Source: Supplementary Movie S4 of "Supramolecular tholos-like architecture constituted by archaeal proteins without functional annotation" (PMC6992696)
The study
The authors examine how two proteins of the archaeon Pyrococcus furiosus, PbaA (a proteasome-assembling chaperone homolog, known to form a five-membered ring on its own) and PF0014 (no known function), are arranged when they bind each other. They combine high-speed atomic force microscopy (HS-AFM), electron microscopy, native mass spectrometry and solution scattering on purified recombinant proteins; no cells are filmed.

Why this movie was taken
PF0014 carries an added protein, thioredoxin (Trx), at its N-terminus as a position tag. The PbaA/Trx-PF0014 complex was imaged by tapping-mode HS-AFM in buffer at room temperature, on bare mica, a surface used for side views. There is no fluorescent marker: the orange scale is the AFM signal, by usual convention brighter where the surface is higher (the paper gives no colour key). Single panel; printed clock 0 to 11.6 s, 59 frames, so about 0.2 s per frame. Scale bar 10 nm. Untagged complex was filmed separately for comparison.

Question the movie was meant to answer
What does the tagged complex look like in solution, and can the Trx tags be detected, where, and with what behaviour over time?

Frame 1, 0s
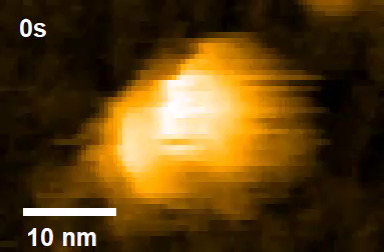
The system is a purified archaeal protein assembly, with no cell around it. PbaA resembles the chaperones that help proteasome subunits assemble, and on its own it forms a homopentamer (PMC3605417). PF0014, whose function is unknown, binds PbaA, and here each PF0014 chain carries thioredoxin at its N-terminus. Thioredoxin is a compact domain of about 12 kDa, only 3 to 4 nm across, so a tag held away from the core should appear as a small bump that reports where PF0014's N-terminus lies. If its connection is flexible, it should move while the core stays put. Bare mica should favour complexes lying on their sides.

At the start, one particle sits on the mica as a tall core, roughly 12 nm across, inside a lower fringe that widens it to about 25 nm, partly through tip broadening. The core has a lower elongated part and, beside it, a very high patch about 6 nm long and 3 nm wide that saturates the scale over the middle. The patch has a straight, abrupt edge and spans many scan lines, so it is real height, but whether it belongs to the core or lies on top cannot be told from one frame. Low material also lies against the outer flank of the elongated part, partly in streaks. The opposite flank is streaked too, as mobile tags or poor tip tracking down a steep side could leave it, so no tag can be assigned yet.

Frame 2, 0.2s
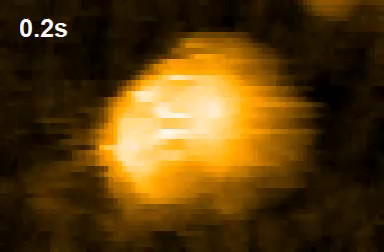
The complex loses the tall patch from its middle within 0.2 s, while the outline beneath stays in place on the mica, so that material was something mobile on the body and not a fixed piece of the core. Only a few short high lines remain where the patch lay. Its loss exposes the core's real second part, a rounder one, about 8 nm from the peak of the elongated part, with a dip between them. The change of peak is therefore uncovering, not subunits rearranging.

Two other regions change at the same moment. The end of the elongated part nearest the lost patch becomes higher, and the low material against its outer flank thins, leaving short streaks. One or more Trx domains leaving the middle, some settling back beside it, would fit; loosely bound protein or a brief tip instability would too. On the opposite flank the broad streaked fringe persists, with streaks on different scan lines, which mobile material or poor downhill tracking could produce. No discrete tag can yet be followed.

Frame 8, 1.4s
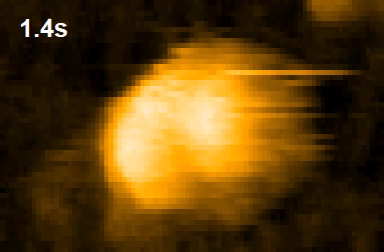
The complex settles into its two-part core for the next 1.2 s while only its surroundings flicker, so the assembly behaves as a stable body with something less settled around it. The tall patch does not return. One high part is elongated and the other rounder; they join at one end and leave a notch at the other, now easier to see because the bright lines that crossed the dip fade by 1.4 s. This probably reflects material leaving the middle, not subunits opening. The core and a neighbouring particle shift together by only about half a nanometre, so that movement is drift.

The fringe streaks keep changing lines but recur mainly on one flank, while those on the opposite flank come and go. A fixed preference for one flank fits poor downhill tracking better than mobile tags. At 1.2 s one very high line trailed off across that flank, and another now reaches beyond it. A mobile Trx domain could have kicked the tip, but one-line events cannot identify a tag.

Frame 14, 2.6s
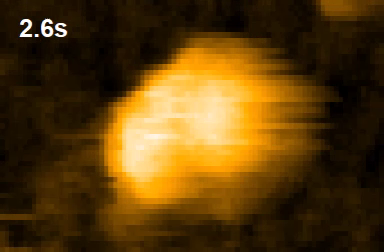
The PbaA/Trx-PF0014 core holds its two-part form for another 1.2 s, with no sign of subunits separating or rearranging. By 2.6 s the complex looks slanted, but the neighbouring particle has shifted with its near end by about 1 nm while its far end barely moves. That fits drift during the scan better than bending of the protein.

From 2.0 s, brief high lines return on and beside the elongated part, partly masking the dip again. This supports reading the clearer notch at 1.4 s as less interference. A mobile tag passing over the core could give such lines, as could unstable tip contact.

The side fringe still flickers between scan lines, mostly on the same flank. Similar streaks now appear on the mica well away from the complex, so streaking alone cannot identify Trx; loosely bound protein may cause those. A faint low shoulder beside the notch spans several lines and recurs, making it a better candidate for real material, though not yet assignable to a tag.

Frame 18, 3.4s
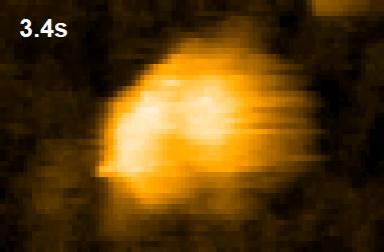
The complex holds its two-part core for another 0.8 s, and low material around it now looks more persistent than line noise. The notch is clear at 2.8 s, partly masked at 3.0 s and clear again by 3.4 s, so the interference is intermittent while the protein arrangement beneath looks stable.

On the mica beside the elongated part, opposite the main streaked flank, a faint patch about 5 nm from the core spans many lines and recurs in every frame. Loose streaks farther out peak at 2.8 s and then fade, leaving the patch behind. It could be Trx domains reaching out from PF0014, blurred by motion, but it is very low and could equally be separate adsorbed protein. The low shoulder beside the notch also persists, as does a faint margin at the opposite end of the complex from 2.8 s.

At 3.4 s the elongated part briefly juts out by 1 to 2 nm over a few lines. A tag or a tip jump could do this, so it is not evidence of rearrangement.

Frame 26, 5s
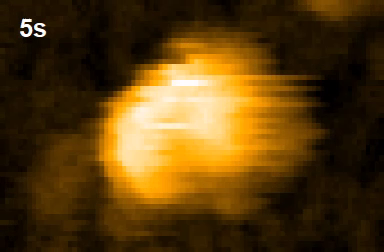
The complex's core stays intact, but tall material returns to its middle and this time stays for several frames, the best candidate since the opening patch for a mobile Trx domain. The notch is still visible at 5 s, and the jut seen at 3.4 s is gone by 4.0 s. At 4.4 s a very high patch, about 4 by 5 nm, bridges the two parts near their joined end. It is still there at 4.6 s and largest at 4.8 s, about 4 nm long with spots beyond it; by 5 s only isolated high lines remain. Tall material thus occupies the same region for about half a second, although its shape differs in each frame.

Unlike one-line events, the patch spans several lines, and a Trx domain blurred by the tip could be about that size. A lower line interrupts it at 4.4 s, so the material probably moves during the scan. When it appears, the end of the elongated part beside it becomes lower, and that end recovers by 5 s. Material shifting from that end to the middle and back would explain both. Loosely bound protein or unstable tip contact remains possible. At 4.8 s one of the highest lines trails across the main streaked flank, evidence that poor downhill tracking contributes to that fringe.

The faint patch beside the elongated part and the shoulder by the notch persist, still unassigned.

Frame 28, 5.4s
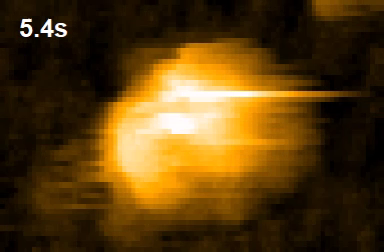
The complex returns to an undisturbed core and then, within 0.2 s, high material reappears on top, so whatever rises there comes and goes while the body beneath survives. At 5.2 s both parts and the notch are clear, with nothing capping them. At 5.4 s one compact high patch, about 4 by 2 nm, sits over the dip, and a second lies 3 to 4 nm away near the joined end, with several lower lines between them. These could be two Trx domains, or one that moved and was scanned twice; unstable tip contact remains possible. The rounder part is less distinct, probably masked. The highest line trails past the usual flank, again as poor downhill tracking would produce.

The faint patch on the mica beside the elongated part, smooth until 5.2 s, breaks into separate lines, some reaching the core. Its material has probably become mobile, as a tethered Trx or weakly adsorbed protein could. Recurrence near the same site favours attached material for the high patches, without proving it is Trx.

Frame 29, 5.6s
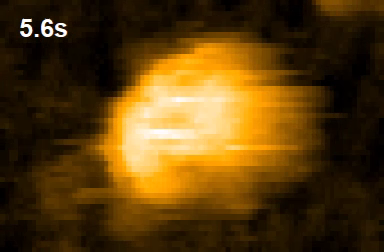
The complex still has its two-part core, and the high material on top has thinned within 0.2 s, so whatever rises there does not stay put. The rounder part, indistinct at 5.4 s, is plainly visible again, which supports masking over any loss or rearrangement of subunits. In place of the two compact patches there are now narrow high lines, one near the joined end and a slightly thicker one reaching from the elongated part into the dip. Lines across the notch's open end make the dip look almost enclosed, but they last only a few scan lines, so this is not evidence that the core closes into a ring.

A Trx domain moving faster than the scan could be caught this way, as could intermittent tip contact. The long trailing line has gone with the tallest patch, as poor downhill tracking would predict, though shorter streaks remain on that flank. The faint patch on the mica is smoother again, so its breakup at 5.4 s was brief and the material has not left.

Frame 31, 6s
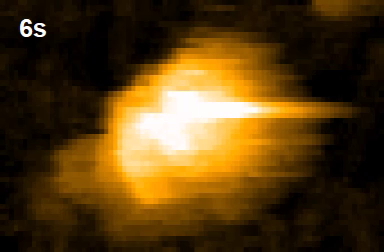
The complex again acquires tall material on top within 0.2 s, now the largest such patch so far, and a low lobe firms up at its side. At 5.8 s both parts of the core and the dip are visible, with only thin high lines near the joined end. By 6 s a continuous patch, about 5 to 6 nm across, covers the dip and part of the joined end, its edges stepping sideways between lines as though the material moved during the scan. One or more Trx domains lingering there would fit, but the patch could be loosely bound protein or tip instability. The three bright lines trailing off the usual flank are probably poor downhill tracking.

The faint patch beside the elongated part becomes a higher, smoother lobe touching the core, as a tethered domain settling against it would; adsorbed protein remains possible.

At 5.8 s the dip again looked almost enclosed, so I dismissed that outline too readily at 5.6 s, though bridging tags could also produce it.

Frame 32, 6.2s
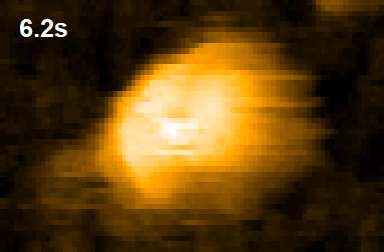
The complex loses most of the tall material from its top within 0.2 s, while the core beneath stays in place. The 5 to 6 nm patch is reduced to a spot about 2 to 3 nm across at the edge of the dip, with a few short high lines beside it. Such rapid loss fits a tethered Trx domain moving away better than subunits leaving the core, but loose protein or unstable tip contact could also explain it.

Both parts of the core reappear, with high material almost all round a small dip. This enclosed outline has now recurred, but bridging tags could still produce it, so it does not establish a ring.

The low lobe beside the elongated part becomes fainter and breaks into lines again, so its apparent settling at 6 s did not last. The long trail vanishes with the tall patch, supporting poor downhill tracking there; the shorter fringe streaks remain and may include mobile protein.

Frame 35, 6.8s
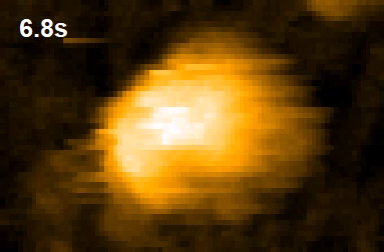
The complex again gains tall material on top within about 0.6 s, over a core that keeps both its parts. At 6.4 s a spot a few nanometres across appears at one end of the core, with only thin high lines over its middle. By 6.6 s that spot is gone and a narrow high bar crosses the middle, and at 6.8 s a compact patch, about 5 by 4 nm with stepped edges, covers the dip close to where the 6.2 s spot lay. Repeated return to this area fits a Trx domain tethered nearby, though the frames cannot show whether one tag moved or several took turns. An isolated streak on bare mica is a reminder that loose protein or tip jumps persist.

The patch on the mica is smooth at 6.4 s, then breaks into lines reaching the core at 6.8 s, probably renewed mobility. I tied the long flank trails too closely to tall patches: they lengthen at 6.4 s on other lines, yet are short at 6.8 s despite the patch, so mobile protein may contribute.

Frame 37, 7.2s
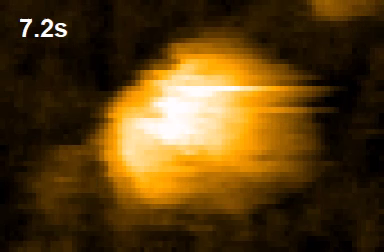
The complex breaks up and then rebuilds its high cap within 0.4 s, over a core that stays in place. By 7 s the compact patch has given way to a spot about 2 to 3 nm across near the joined end, another over the middle and narrow high lines, one crossing the notch. The core's two parts show between them. By 7.2 s high material forms one nearly continuous band, about 5 to 6 nm long, from the joined end across the dip, with ragged edges.

Trx domains that separate and gather again would look like this, but one fast-moving domain scanned at several places, or unstable tip contact, could too, so the spots cannot be counted as tags.

The mica patch still sends lines toward the core at 7 s but is smoother and faint by 7.2 s, so its mobility is again temporary. The longest flank trail at 7.2 s continues directly from a very high line, as poor downhill tracking would produce, though not every trail has such a source.

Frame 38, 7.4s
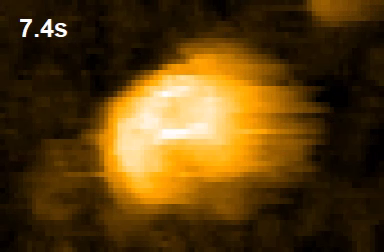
The complex loses its high cap within 0.2 s, exposing a core that is still in place and still two-part. What remains high is a narrow bar, about 5 nm long but only a couple of scan lines thick, spanning the notch between the two parts, and a small spot near the joined end. Trx domains leaving the top, or moving too fast to be scanned whole, would produce this; loosely bound protein or unstable tip contact still could.

With the cap gone, the core shows a shallow dip enclosed all round, as at 5.8 and 6.2 s. Its return suggests a real hollow, but the bar supplies one side and the notch stays open beyond it, so bridging material could complete the outline and a ring is not established.

The flank fringe remains broad and streaked without the cap; only one streak lines up with the bar, so tall material alone does not explain it. On the mica patch, one line reaches the core again, too brief to show a tag.

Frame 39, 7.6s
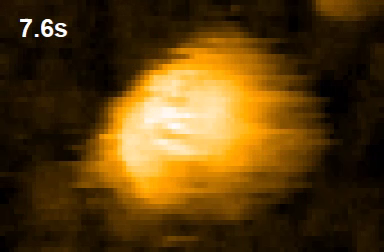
The complex gains low material against its elongated part within 0.2 s, while its core stays in place. Where the mica patch had sent only single lines to the core, a shoulder now spans many lines, about 6 nm along the flank and reaching 4 to 5 nm out, and the patch farther away is fainter. Material moving inward from the patch would explain both, as a tethered Trx domain drawing close to the core might. The core and the neighbouring particle drift by 1 nm or less, and away from the shoulder's side, so drift does not account for it. The stepped outer edge suggests the material is still moving, and loosely adsorbed protein remains possible.

On top, the bar gives way to a high patch beside the elongated part and short slanting high lines across the middle, probably mobile material or unstable tip contact. They break the enclosed dip into thin low lines, so my 7.4 s inference of a real hollow was too strong. The notch remains open.

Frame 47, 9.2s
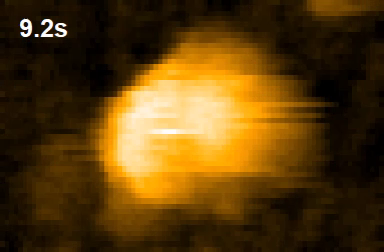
The complex lets go of the low shoulder beside its elongated part, while its core stays in place. The shoulder shrinks by 7.8 s and is gone by 8.2 s, leaving a clean flank, as the fainter patch farther out on the mica becomes smooth and clear again. This reversal supports material moving between the two sites, as a tethered Trx domain could, although weakly adsorbed protein could do the same. By 9.2 s the patch again sends a few lines toward the core.

On top, the mottled high material at 7.8 s gathers into a narrow high strip along the inner rim of the notch at 8.0 s and has mostly cleared by 8.2 s. The two parts then appear joined at one end, with the notch open from 8.4 to 9 s. Uncovered, the core resembles an arch, so the enclosed dips seen earlier were probably completed by bridging material. A compact high patch returns over the middle at 8.8 s, about 11 square nanometres in area, and the nearby end of the elongated part is lower in that frame, as when tall material rose at 4.4 s. By 9 s two smaller pieces remain, one at the joined end, and by 9.2 s a single main line is left. Mobile Trx or unstable tip contact still fits.

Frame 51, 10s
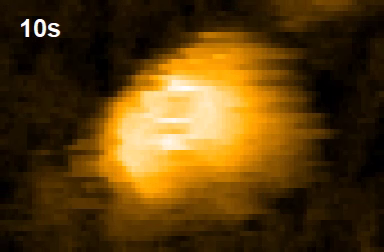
The complex spends about half a second almost uncovered, then regains scattered high material, while its two-part core stays in place. From 9.4 to 9.6 s the last thin high lines vanish, leaving the two parts joined at one end and the notch open. This second clear view supports the arch outline. At 9.8 s a high patch appears where the elongated part meets the joined end. By 10 s narrow high spots, 2 to 4 nm long, lie at the joined end, over the middle and across the notch, again making the dips between them look enclosed, as bridging material would.

The mica patch is distinct and rounded at 9.6 s, then fades by 10 s as short lines reach the elongated part. A tethered Trx domain moving inward would fit, as before. However, at 10 s the complex's far margin is also ragged and the neighbouring particle looks displaced and smeared, so unstable scanning probably contributes to this burst, and it is weaker evidence for tags.

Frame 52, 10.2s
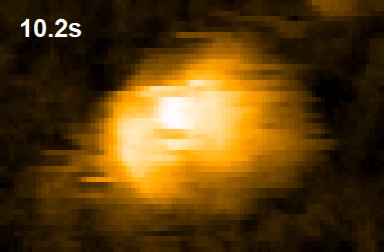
The complex gathers its scattered high material into one compact patch on top within 0.2 s, and the body beside it changes too. The patch, about 4 by 3.5 nm, fills much of the dip seen at 10 s and merges with the rounder part, leaving only a thin low gap on its notch side. It spans about six consecutive lines with fairly aligned edges, so the material probably stayed put for some 20 ms, as a Trx domain pausing against the core might. The neighbouring particle is compact again, so scanning looks steadier than at 10 s. Loosely bound protein remains possible, and one patch cannot show how many tags are present.

As the patch forms, the end of the elongated part near the joined end becomes lower and the complex's whole outline shrinks by about 5%, while the other end of the elongated part keeps its height. Material moving from that end onto the middle would explain this, as at 4.4 and 8.8 s. Low material also reaches the outer flank over many lines, nearly as strongly as at 6 s, while the mica patch beyond remains visible. Tall material on top and low material at this flank have now risen together at 0, 6 and 10.2 s, which might reflect several tags moving at once or a change in tip contact that affects both.

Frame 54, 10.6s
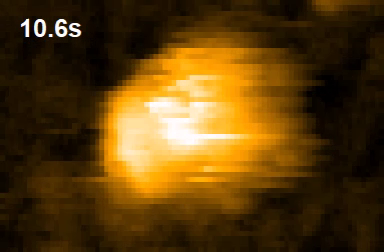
The complex's high material spreads and divides, and the rounder part of its core begins to lose height. By 10.4 s the compact patch has become a wedge, broadest toward the joined end and tapering into the notch. By 10.6 s a thin high piece lies beside the elongated part, and a thicker patch, about 4 by 3 nm, sits closer to the notch than the 10.2 s patch. The lower edge of the elongated part barely moves, so drift does not explain this. One Trx domain shifting during the scan, or two moving apart, would fit; loose protein or unstable tip contact remains possible.

The outer side of the rounder part drops and its high edge retreats by about 2 nm by 10.6 s, and the end of the elongated part near the joined end stays low. Covering material cannot lower a surface the tip scans from above, so masking does not explain the loss; part of the complex has moved, settled or left, or the tip is tracking that side poorly.

The elongated part's flank is nearly clear, so the outlying material there has quietened while the top stays active. The longest trail in each new frame continues from a very high line, as poor downhill tracking would produce. Ragged lines at the far margin at 10.6 s make the apparent widening there doubtful.

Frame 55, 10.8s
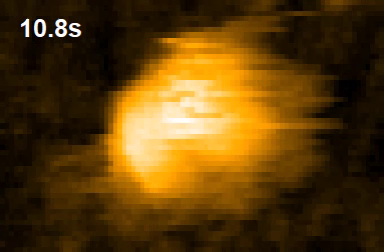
The complex sheds most of its high cap within 0.2 s, and the uncovered rounder part is still lower than it was before 10.4 s, so the body itself has changed. The thick patch nearest the notch is gone; only a line or two about 4 nm long remains very high, with mottled, lower material between it and the joined end, and the notch is open. A Trx domain swinging away, or moving too fast to be scanned whole, would fit; loose protein or unstable tip contact remains possible.

The high area of the complex is now about 84 square nanometres, against roughly 100 to 105 through most of the movie, because the rounder part and the joining end of the elongated part are both low. The free end of the elongated part keeps its full height, so this is a local change and not a change of display or of the whole tip signal. Half of the complex may have tilted or settled toward the mica, or lost material.

The core and the neighbouring particle shift the same way by about 1 nm, which is drift. On the mica beside the elongated part, low material returns over many lines and reaches the core, so the quiet there was temporary. Ragged lines persist at the far margin, leaving its apparent extension toward the neighbour doubtful.

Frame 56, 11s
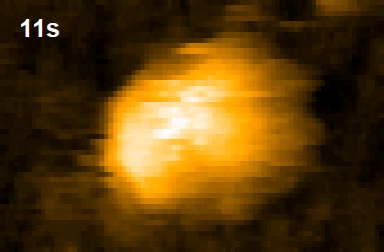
The complex regains broken high material over its middle within 0.2 s, while the altered core beneath stays altered: the rounder part and the joining end of the elongated part remain low, and the free end remains high. The notch is open. The line or two that were very high at 10.8 s give way to a stepped, slanting patch, about 3.5 nm long, over the inner side of the elongated part and the middle, with a separate spot toward the joined end. A Trx domain shifting as it is scanned could leave these steps, but loose protein or unstable tip contact still could, and the two pieces cannot be counted as two tags.

The tall material therefore still comes and goes after the core's change, so the mobile component has not been lost along with it. The core and the neighbouring particle again move the same way by roughly 1 nm or less, mostly drift. The longest flank trail goes although high material increases, so height alone does not set trail length. Low material on the mica persists but reaches the core less. The far margin looks less ragged, although the rounder part stays low, so that loss does not depend on the unstable scanning there.

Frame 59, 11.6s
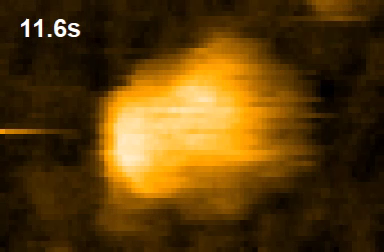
The complex loses its high cap, rests almost uncovered, and shows that its core has changed lastingly. The stepped patch is gone by 11.2 s. The joining end of the elongated part is now lower by roughly a fifth on the display's height scale than in earlier quiet frames, and the rounder part by about a tenth, while the free end of the elongated part is as high as ever. At 11.4 s what remains is one compact high part and one lower, rounder part about 9 nm away, with the notch open and a saddle between them that is lower than either. By 11.6 s a few moderately high lines bridge the saddle again, but the joining end and rounder part stay low.

The joined end was high in the quiet frames from 1.4 to 9.6 s, so its loss is a real change in the body and not merely the removal of the cap. Tags that had rested there may have moved or left, half of the complex may have tilted toward the mica, or repeated tapping may have damaged it. The movie does not separate these.

The mica patch is faint in all three frames, close to its background, so that material too is largely lost or spread out. A streak on bare mica at 11.6 s shows that tip jumps or loose protein persist, and flank streaks continue with the top clear.

Over most of 11.6 s the movie fits a stable core carrying flexibly tethered Trx domains, with a change of the core at the end. It cannot count the tags.

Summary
The system is one purified complex: PbaA, a homolog of proteasome-assembling chaperones that is a homopentamer on its own (PMC3605417), bound to PF0014 carrying Trx at its N-terminus. Until about 10 s the complex keeps a two-part core on the mica, with about 1 nm of drift, while material on and around it changes between frames and even between scan lines. A tall patch covers the middle at 0 s and is gone at 0.2 s. The top is then quiet for 4 s. From 4.4 to 11 s tall patches 3 to 7 nm across repeatedly appear over the middle and joined end (4.4 to 4.8, 5.4, 6, 6.8 to 7.2, 8.8, 10.2 to 10.6 s). Their shape changes within 0.2 s, though the region can stay occupied for about half a second. In many of these frames the joining end of the elongated part is lower, as if material had moved from there. Low material beside the elongated part gathers against the core at 0, 6, 7.6 and 10.2 s and withdraws. From 10.2 to 11.2 s the core itself changes: the joining end and the rounder part become lower and stay so, while the free end keeps its height. The simplest reading is a fairly rigid assembly carrying small domains on flexible links, part of which tilts, settles or loses material at the end.

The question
The movie largely answers it. In solution the tagged complex looks like a compact two-part body, roughly 12 nm across with peaks about 8 nm apart, inside a lower fringe (clearest at 1.4 and 9.6 s). Probable Trx tags appear as transient high patches over the middle and joined end (6, 6.8, 7.2 and 10.2 s), moving faster than one frame. The paper's untagged complex supports this: it is two-ended, with peaks about 12 nm apart and a lower waist, and no patch spanning several scan lines rises on it in 12 frames (3.3 s). Neither does one on an untagged complex with shortened PbaA in 21 frames of another movie. The tagged complex shows such patches in about 24 of its first 56 frames. The support is limited, because the untagged recording is shorter than the tagged complex's own 4 s quiet spell and only a few particles are compared. Single high lines, and streaks mainly on one flank, also occur on the shortened-PbaA complex without Trx, so they are not evidence of tags. The low patch beside the elongated part is a weaker candidate, since PF0014 alone also leaves small particles that come and go on its surface. The tags cannot be counted or tied to individual PF0014 chains.

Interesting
1. Tall material returns mainly between the two parts, where the untagged complex has its lower waist. PF0014's N-termini might face this middle region, between two PbaA-containing ends seen side-on. Confidence is moderate. Labelling the N-terminus with gold for electron microscopy, and moving Trx to the C-terminus, would test it.

2. The joining end of the elongated part often drops when a patch rises over the middle (4.4, 6, 7.2, 8.8 s) and recovers when it goes. A tag might rest at that end and swing inward. The link is only moderate and fails at 6.8 s, so confidence is low to moderate. HS-AFM with linkers of different lengths, and faster scanning of this region, would test it.

3. After 11.2 s the complex shows two parts with a lower saddle, closer to the untagged form. Tags may have left the middle, or half of the complex may have tilted or been damaged by the tip. Confidence that the change is lasting within the movie is high, in its cause low. Longer recordings at several tapping forces would separate these.

